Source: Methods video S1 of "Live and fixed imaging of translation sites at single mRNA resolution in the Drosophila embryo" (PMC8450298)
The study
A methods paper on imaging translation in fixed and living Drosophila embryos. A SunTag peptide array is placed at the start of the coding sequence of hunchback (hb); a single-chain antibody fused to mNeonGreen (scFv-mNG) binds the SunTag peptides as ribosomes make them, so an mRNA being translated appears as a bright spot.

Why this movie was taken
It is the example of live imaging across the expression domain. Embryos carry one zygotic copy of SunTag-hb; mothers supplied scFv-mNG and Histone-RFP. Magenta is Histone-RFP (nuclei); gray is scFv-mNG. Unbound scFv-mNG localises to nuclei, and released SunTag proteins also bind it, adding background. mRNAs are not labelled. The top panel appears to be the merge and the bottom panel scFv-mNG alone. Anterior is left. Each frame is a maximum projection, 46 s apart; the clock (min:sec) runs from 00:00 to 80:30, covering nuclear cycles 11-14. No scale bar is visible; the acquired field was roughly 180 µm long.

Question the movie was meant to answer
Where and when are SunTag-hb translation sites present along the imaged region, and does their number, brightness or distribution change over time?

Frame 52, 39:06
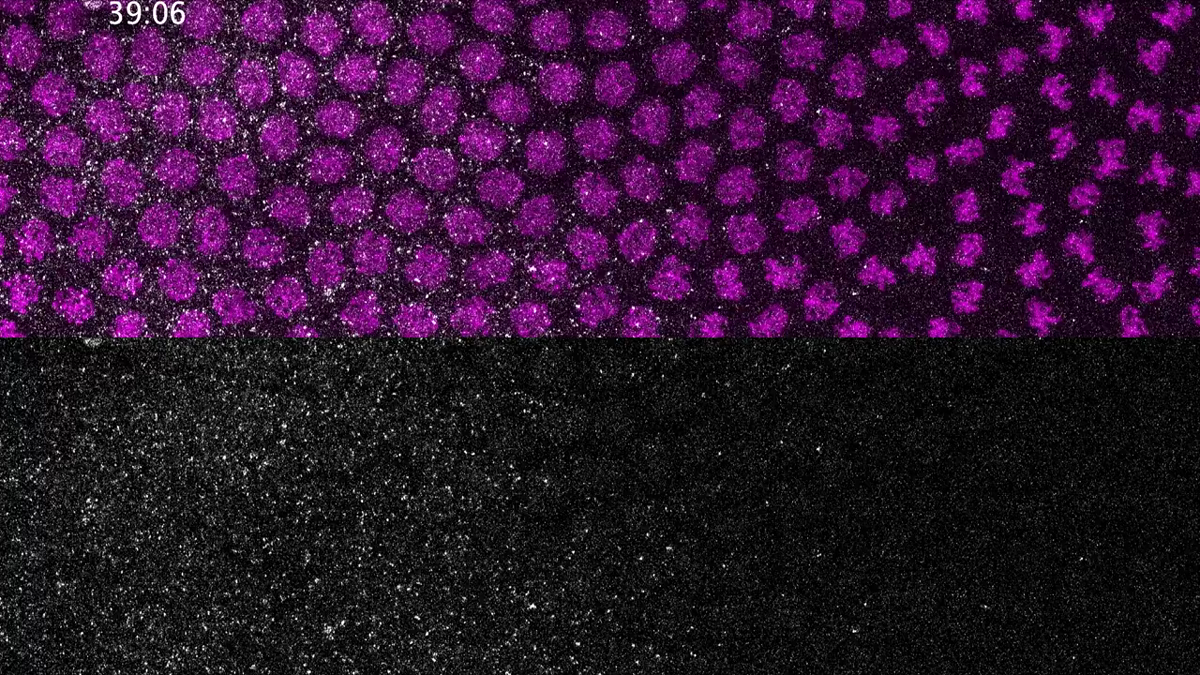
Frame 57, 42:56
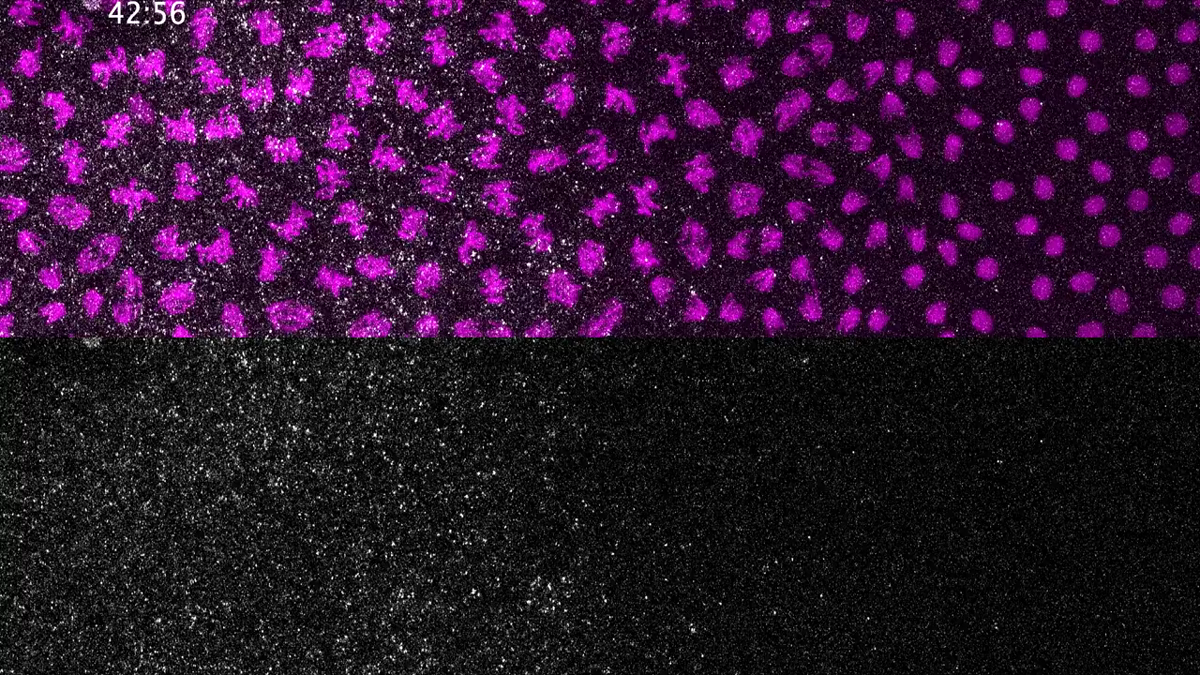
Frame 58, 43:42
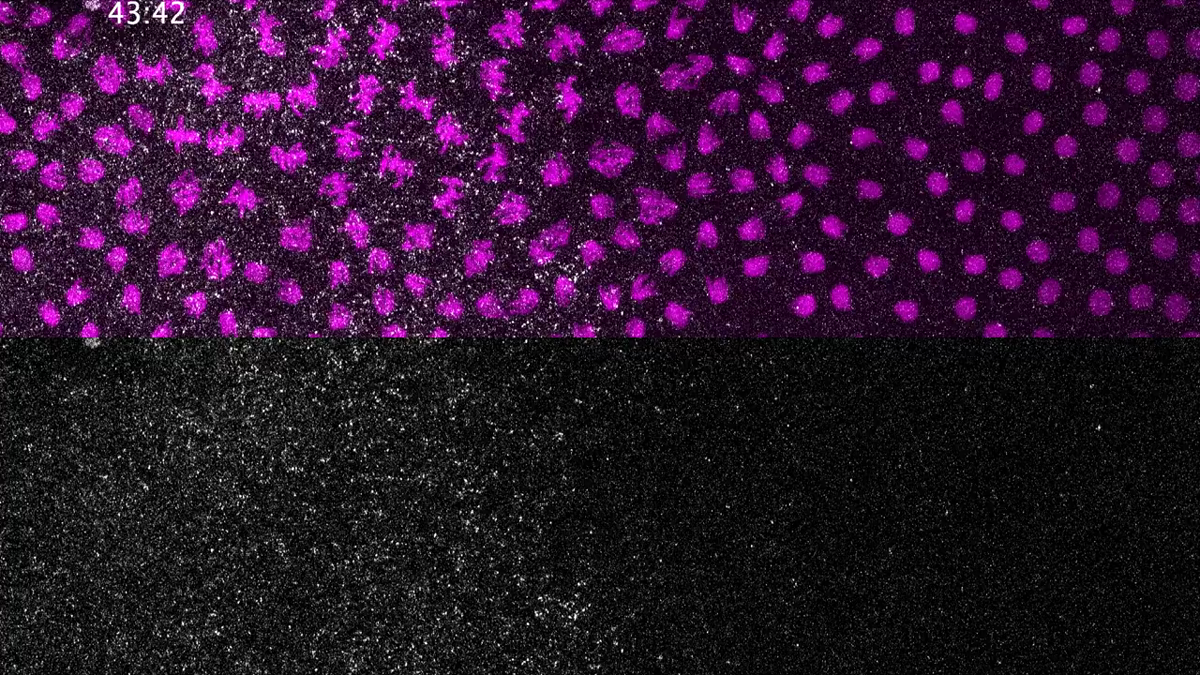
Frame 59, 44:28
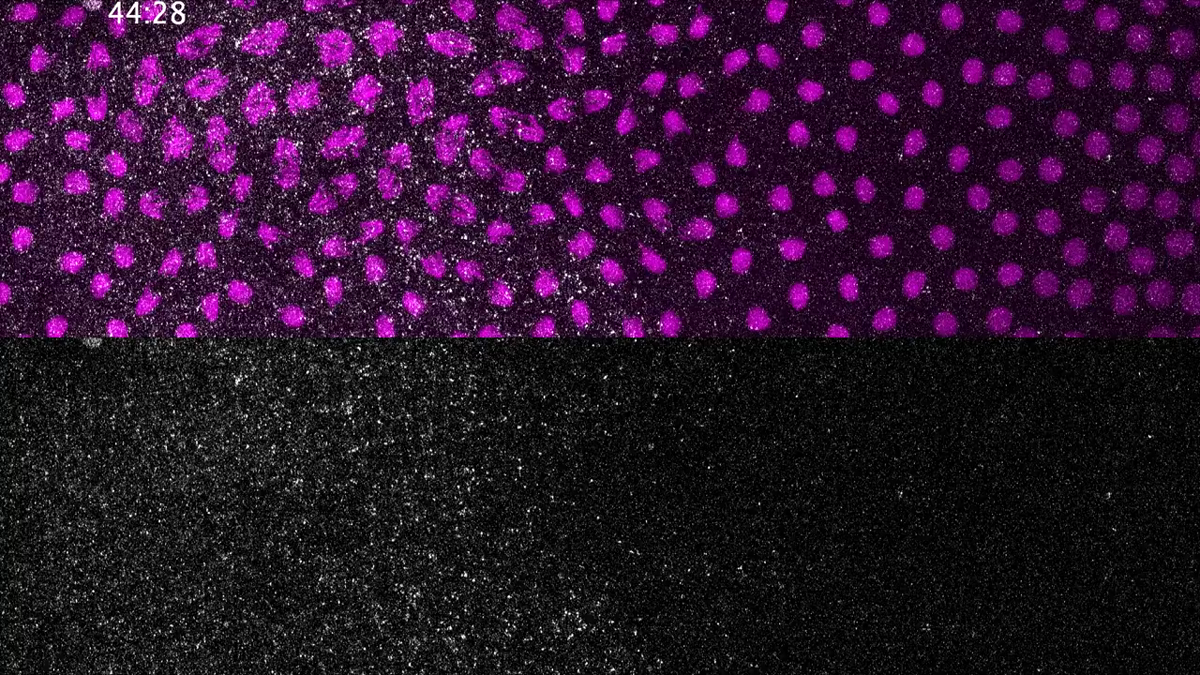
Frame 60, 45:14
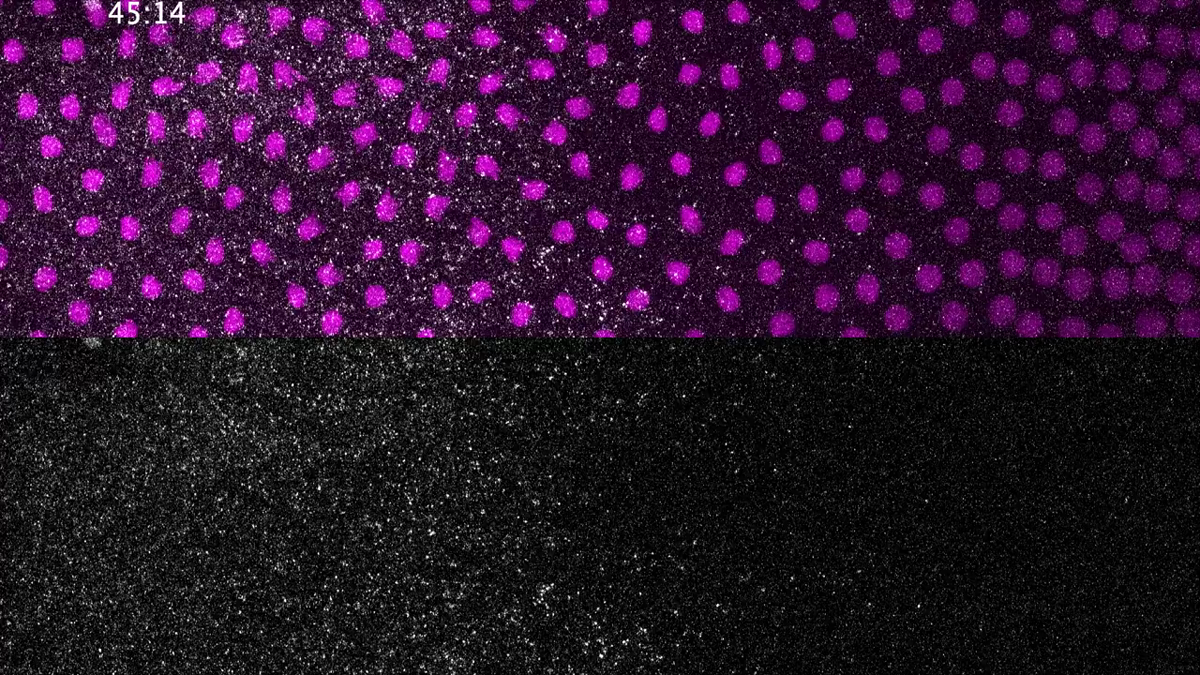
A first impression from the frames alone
The posterior translation band begins before or during the cycle 13 division, not after it. Seen: at 41:24-44:28, with chromosomes condensed or separating, the most distinct spots already cluster near the boundary on one side while the rest of the domain is a fine haze. That region then leads into the loose band at 51:22-53:40. Established knowledge: related work describes late SunTag-hb translation retreating to a posterior band. Inference: if polysomes near the boundary persist through mitosis, the band would be partly inherited from cycle 13 mRNAs rather than built only by cycle 14 transcription, so the spatial bias in translation would predate cycle 14. Lower haze near the boundary could also make the same polysomes easier to see.

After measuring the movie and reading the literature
Translation retreats backward before cycle 13 division
In the one fly embryo filmed, hunchback protein production is already fading from the head end before and during the thirteenth nuclear division, so the later narrow band is the end of a gradual retreat that the authors had already described.

Two tests that the inheritance idea needs cannot be run here: single sites cannot be followed through division at 46 s, and mRNA is unlabelled. All counts come from one embryo.

The first reader proposed that the posterior band of hunchback translation in cycle 14 begins before or during the preceding division. The timing is right in this embryo, but it is already published.

The median position of translation sites moves backward from 272 px at the cycle 13 peak to 314 at metaphase, 347 in anaphase, 410 just afterwards and 588 in the mature band. The direction is the same at five of five detection thresholds, and the kymograph shows one continuous sweep. By frames 52-58 the anterior keeps 31% of its peak and the edge about half. Edge sites also become relatively brighter, a bias absent at the cycle 13 peak. The cycle 12 division shows no such trend.

Several measurements went against the description. At metaphase the anterior is not only haze: most sites still lie in front of the edge. The lower-side cluster is visible, but that side has led since cycle 12, suggesting a tilted embryo or slanted boundary. The reach past the old edge arises after local anaphase, when counts rise from about 27 to 48 per frame. That rise weakens for bright sites and is not significant for the brightest.

Is it an illusion of contrast? Artificial spots slightly above threshold were recovered at 82-97% in the anterior and 94-100% behind it, and haze slightly favours counting faint anterior spots. Haze barely changes between metaphase and band stage while anterior sites vanish. Real dimming by antibody depletion is not tested by implants; the authors report controls against it.

Does the band inherit cycle 13 messages? Sites remain near the edge throughout division, and the fringe begins to recover probably too soon for new messages; the latter is inference. Displacement by the division wave could contribute: matching was unreliable at the critical frames, though the haze edge hardly moved.

The source paper states that the domain contracts from the anterior 'starting at late nc13'. The parent paper reports this shift at late nc13 in two embryos and early nc14 in a third, so it does not always precede division. All eight source figures were opened; none shows axial profiles through mitosis. I could not see the parent paper's Fig. S3. What is left as new is the partial fall and recovery of the rear fringe, in one embryo. Fixed anaphase and telophase embryos with mRNA probes would test it.

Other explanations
1. Visibility: haze and antibody depletion dim or hide anterior sites. FOR: the brightness bias appears as protein accumulates. AGAINST: implanted spots down to amplitude 50 are recovered nearly equally; haze is similar at frames 55 and 72 while sites vanish; authors' controls, including scFv without the NLS, keep the band. Implants test hiding, not real dimming by depletion. About 0.15 as main cause.
2. Band built only by nc14 transcription. FOR: outermost fringe rises after division. AGAINST: shift starts before mitosis; rise begins within a frame or so of local anaphase. About 0.1 as sole cause.
3. Post-mitotic fringe is displacement by the division wave. FOR: histone matching gives about +50-70 px posterior motion near x 460-660 around frames 58-61, but correlations are 0.13-0.34 at the key frames; detected nuclei are sparse at frames 60-61. AGAINST: haze edge stays at x 552-563; dim-inclusive counts persist after nuclei settle. About 0.4 as contributor to the fringe.
4. General mitotic dip and recovery of translation. FOR: 600-800 px falls to 0.52 of peak and recovers at low thresholds. AGAINST: anterior does not recover; bright sites do not recover; cycle 12 dip is small. About 0.4 as contributor. A focus change is less likely, about 0.1.
5. Lateral skew from embryo tilt or an oblique boundary. FOR: same skew since nc12. About 0.85 for the skew.

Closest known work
PMC8077512 (Vinter et al. 2021, Development; opened) is the nearest. Same: same system, probably the same embryo. Text says axial profiles were plotted over nc12-14 for three embryos (Fig. S3A, not available here, not viewed) and the peak moves posteriorly 'towards the end of nc13 for embryos 2 and 3, or start of nc14 for embryo 1'; in fixed nc14 about 60% of mRNAs are translated posteriorly and about 5% anteriorly, with fewer ribosomes anteriorly; translation 'persists' in the band. Left as new: only the frame-by-frame behaviour through the division and the dip and partial recovery of the rear fringe, in one embryo. The passages read do not analyse mitosis and name it as future work.
PMC8450298 (source, opened): repeats the late-nc13 statement.
PMC13728150 (bicoid SunTag; abstract opening only): same method, maternal mRNA.
PMC3813724 (mitotic wavefronts; abstract opening only): relevant to displacement at anaphase, no translation.

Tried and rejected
Tracking spots through mitosis: not possible at 46 s; the parent paper also says untethered mRNAs cannot be tracked. Block matching of histone through anaphase: correlations too low at frames 58-60 for a trustworthy displacement. Haze-made or haze-hidden spots: rejected as main source after implants at amplitudes 30-60. Focus change as cause of the fringe: not favoured. Lateral bias as a mitosis event: rejected, present since nc12. My earlier statement that the fringe returns to the full nc13 level: narrowed, it holds at the lower thresholds (30, 40) and not at 50-80. Nuclear counting: transient sparsity, no direction. mmc2 as a repeat: not usable. Six literature searches found no other study of hb translation through this mitosis.

